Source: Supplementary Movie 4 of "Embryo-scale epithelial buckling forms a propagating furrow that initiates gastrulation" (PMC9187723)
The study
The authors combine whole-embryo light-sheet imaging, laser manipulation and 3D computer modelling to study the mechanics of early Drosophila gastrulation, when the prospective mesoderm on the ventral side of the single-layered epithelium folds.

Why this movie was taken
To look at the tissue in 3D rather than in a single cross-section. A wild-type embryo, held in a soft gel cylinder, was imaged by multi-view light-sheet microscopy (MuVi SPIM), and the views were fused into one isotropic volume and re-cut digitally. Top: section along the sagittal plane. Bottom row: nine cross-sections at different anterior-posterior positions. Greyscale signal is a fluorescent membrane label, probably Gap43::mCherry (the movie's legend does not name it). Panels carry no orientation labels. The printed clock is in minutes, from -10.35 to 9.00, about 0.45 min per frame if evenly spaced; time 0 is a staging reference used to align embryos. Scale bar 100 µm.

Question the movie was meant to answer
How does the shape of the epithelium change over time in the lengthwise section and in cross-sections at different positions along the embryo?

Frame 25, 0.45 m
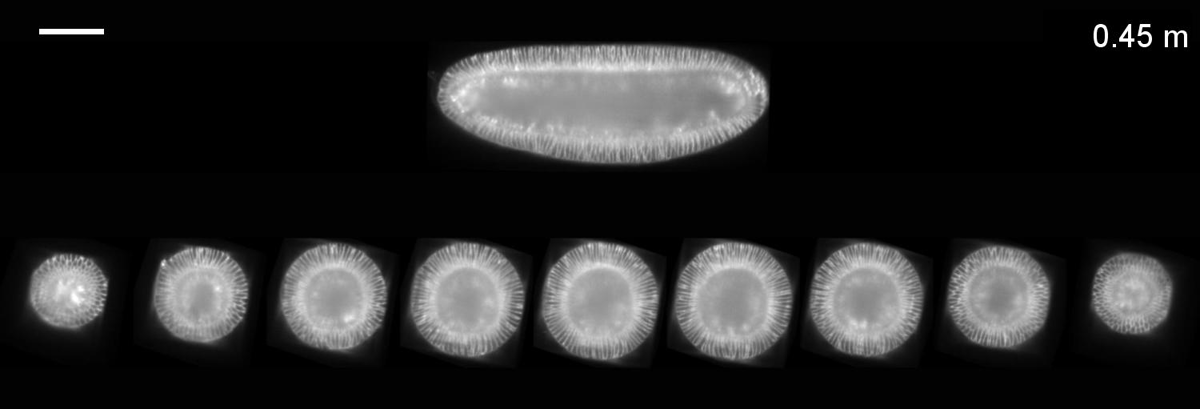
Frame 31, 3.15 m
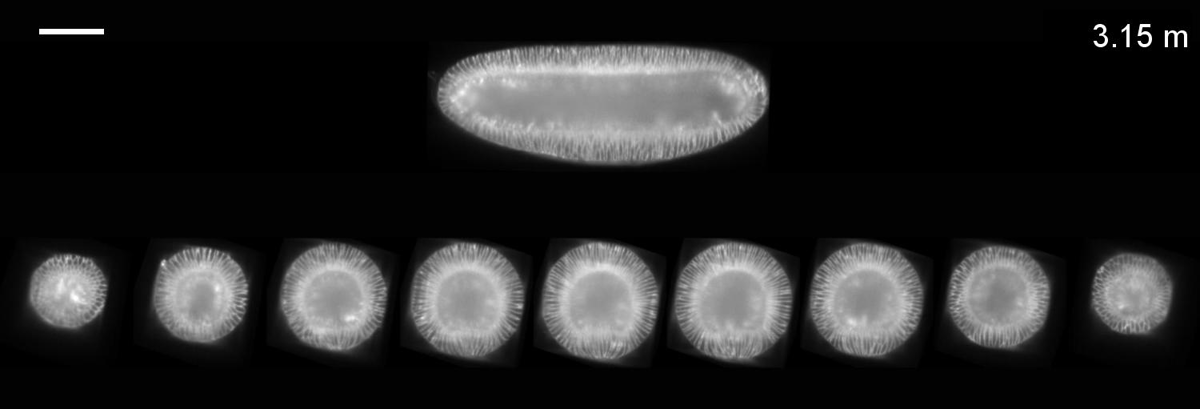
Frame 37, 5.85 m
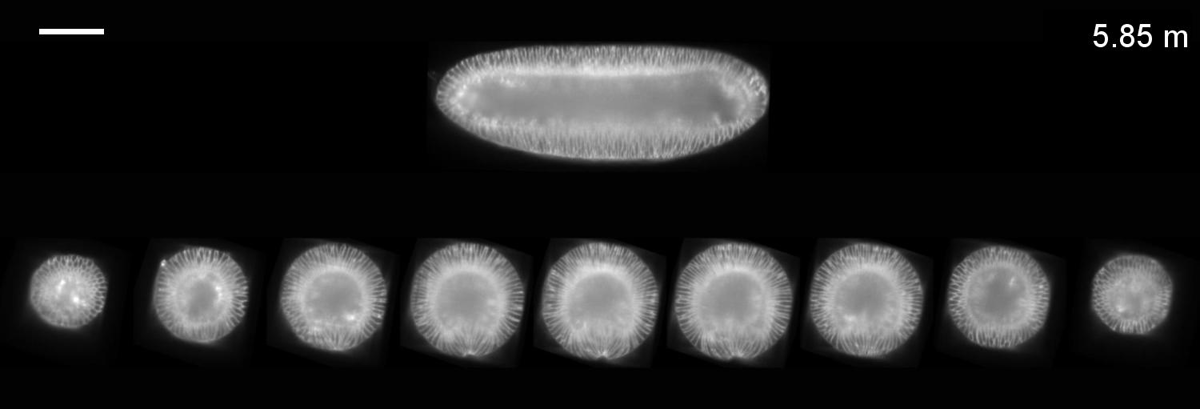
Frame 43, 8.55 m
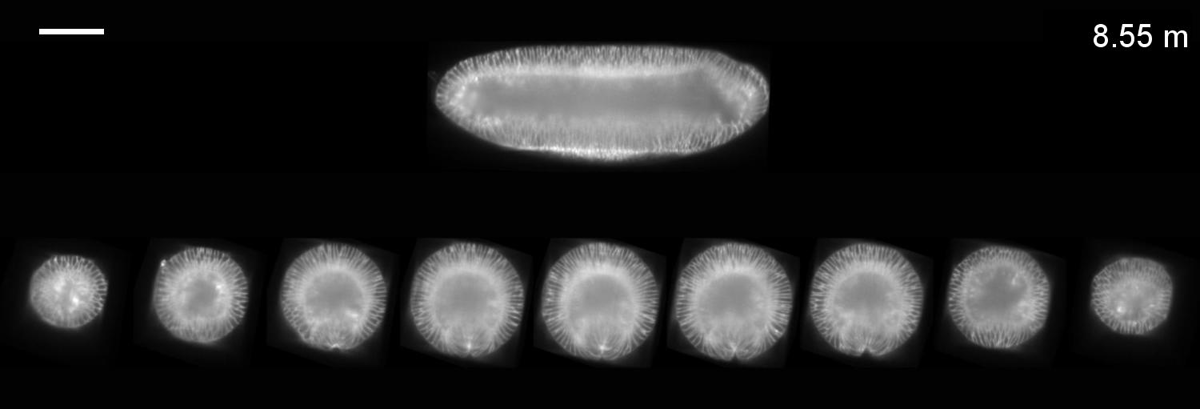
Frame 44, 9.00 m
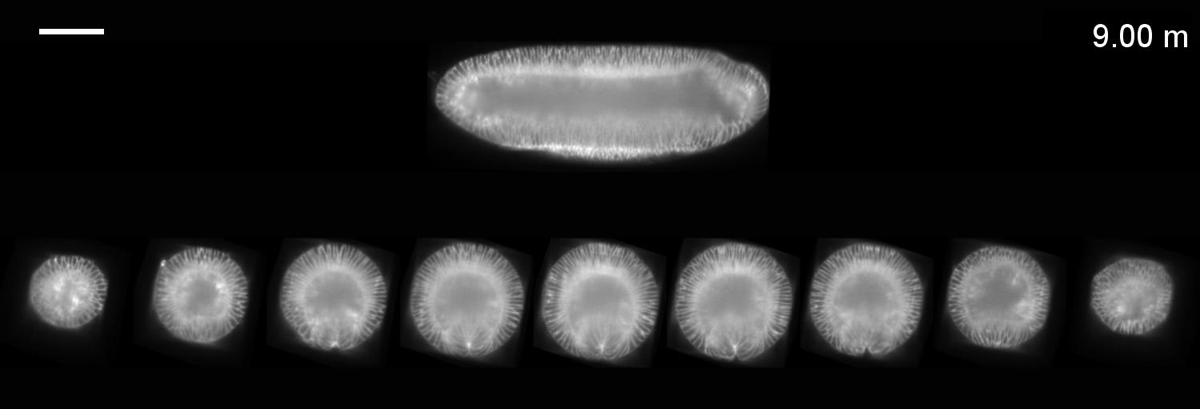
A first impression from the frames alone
The ventral midline apices straighten along the trunk into a taut-looking chord while the flanking tissue keeps the egg's curve. Seen: the convex ventral apical surface flattens over a long stretch from about 4.5 min. From about 7.65 min it becomes a nearly straight, bright line, and by 8.55-9.00 min it meets the curved end tissue at a fairly sharp change of angle, with curved tissue visible outside it. Inference: a contractile band along a convex path shortens toward a chord and cuts inward, so egg curvature would turn lengthwise tension into an inward force. Circumferential bending that is strongest in mid-trunk could give a similar profile, because the most convex part then sinks the most. Established: lengthwise tension in the mesoderm is reported in other work.

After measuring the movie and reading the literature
Fly furrow midline straightens between the egg's ends
As the fly embryo's belly furrow forms, the line of cells along its floor loses about half of its outward bow along the trunk while the ends keep the egg's curve; the source paper itself reports and plots this, and explains it by tension along the line.

What cannot be decided comes first. The movies do not separate tension along the furrow from contraction across it, and no opened movie shows the sagittal profile with contractility blocked. What is seen is the straightening; its cause is inferred.

The prospective mesoderm lies on the more strongly bowed side of the egg. Over 219 um of trunk the ventral outline keeps a curvature of 2.1 per mm until about 4 min, then loses half of it by 7.2-7.65 min, while the dorsal outline stays near 0.35. By frame 41 the 40-60% sites have sunk 6-8 um and the sites at 10, 80 and 90% of embryo length have moved less than 1 um. Curvature concentrates toward the presumed posterior end of the flat stretch, from 2.6 to 4.6 per mm, as the reader described.

Some measurements limit this. The bright line keeps about 7 um of sag, so it is not yet a chord. Only three of five short windows flatten; one mid-trunk window does not. From frame 42 the outer contour bulges again because flanking walls curl in, so the 'curved tissue outside' is mostly that tissue. The anterior end bends too.

Straightening appears in 3 of 3 embryos measured, one per condition: wild type, acellular, and cauterised, where sag first rises and then falls to about 1 um. Movie 5 is the same embryo as Movie 4.

The best explanation is a tensed midline resisted at its ends, together with crosswise contraction; I put it at 65% as a main contributor. It is the authors' own: they report midline flattening, citing this movie, draw the chord and plot AP curvature for six embryos, move the anchors by cauterisation in three repeats, and compare the midline to a cheese-cutter wire.

The reader's cut has partly been done. A line cut across the ventral tissue reversed the furrow in cross-section in four embryos. It also removed crosswise contraction at that spot, so it fits the rival, mid-trunk-first bending, equally well. The arc-length refuter is weak: straightening needs under 1% shortening, and the shortening in the model is larger than in living embryos at the same early time.

So the finding is real, and already a headline result of the source paper. What remains, whether egg curvature sets the inward force, is untested.

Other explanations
(1) Crosswise bending is strongest and earliest in mid-trunk and alone gives a straight apex line: about 30% as the main cause. For: sinking starts mid-trunk (2.5-4.3 um at 40-60% when the 70% site has moved 0.1 um, frame 37), and the paper shows spread from the middle to the ends (Fig. 4b-d). The cut in Fig. 1 fits this equally. Against: it does not naturally predict straightening along a line set by two cauterised points. (2) Whole-embryo shape change or the vitelline membrane: about 3%; ends and dorsal side hold still. (3) Cut plane, drift or display artefact: about 2%; cross-sections show furrow apices, poles move 3 px or less, and it recurs in two other embryos. The bright smear below the line in frames 42-44 is flanking tissue in or near the plane (inference).

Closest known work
PMC9187723, the source (opened): same observation, apparently the same embryo, n=6 curvature plot, and the same string explanation. What is left: a cut scored in sagittal profile and away from the cut, and dependence on egg curvature. PMC5440693, Chanet 2017 (passages opened): tension runs along the furrow and rounder Fat2-RNAi eggs are used to test how tissue shape orients force; no sagittal straightening in the passages read. PMC8896829 (passages opened): AP recoil and invagination depth after Rho1 inhibition; no sagittal midline profile in the passages read. PMC9081377 and PMC11586522: seen only as search results.

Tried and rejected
Correction to my first report: I wrote that no experiment cut the band across its long axis and followed the furrow. Fig. 1 did, in cross-section. I also understated the posterior bend; short windows show curvature concentrating there. The whole-length ridge trace was rejected as unreliable before about frame 40 and the restricted ridge as noisy in frames 32-42. Outer-contour curvature after frame 41 was rejected as a midline measure. The cauterised movie's fitted curvature goes negative (-1.1 /mm), possibly from my fixed window and threshold, so I use its sagitta and direct viewing. Movie 5 was rejected as a repeat. Midline cell shortening could not be measured at this resolution.

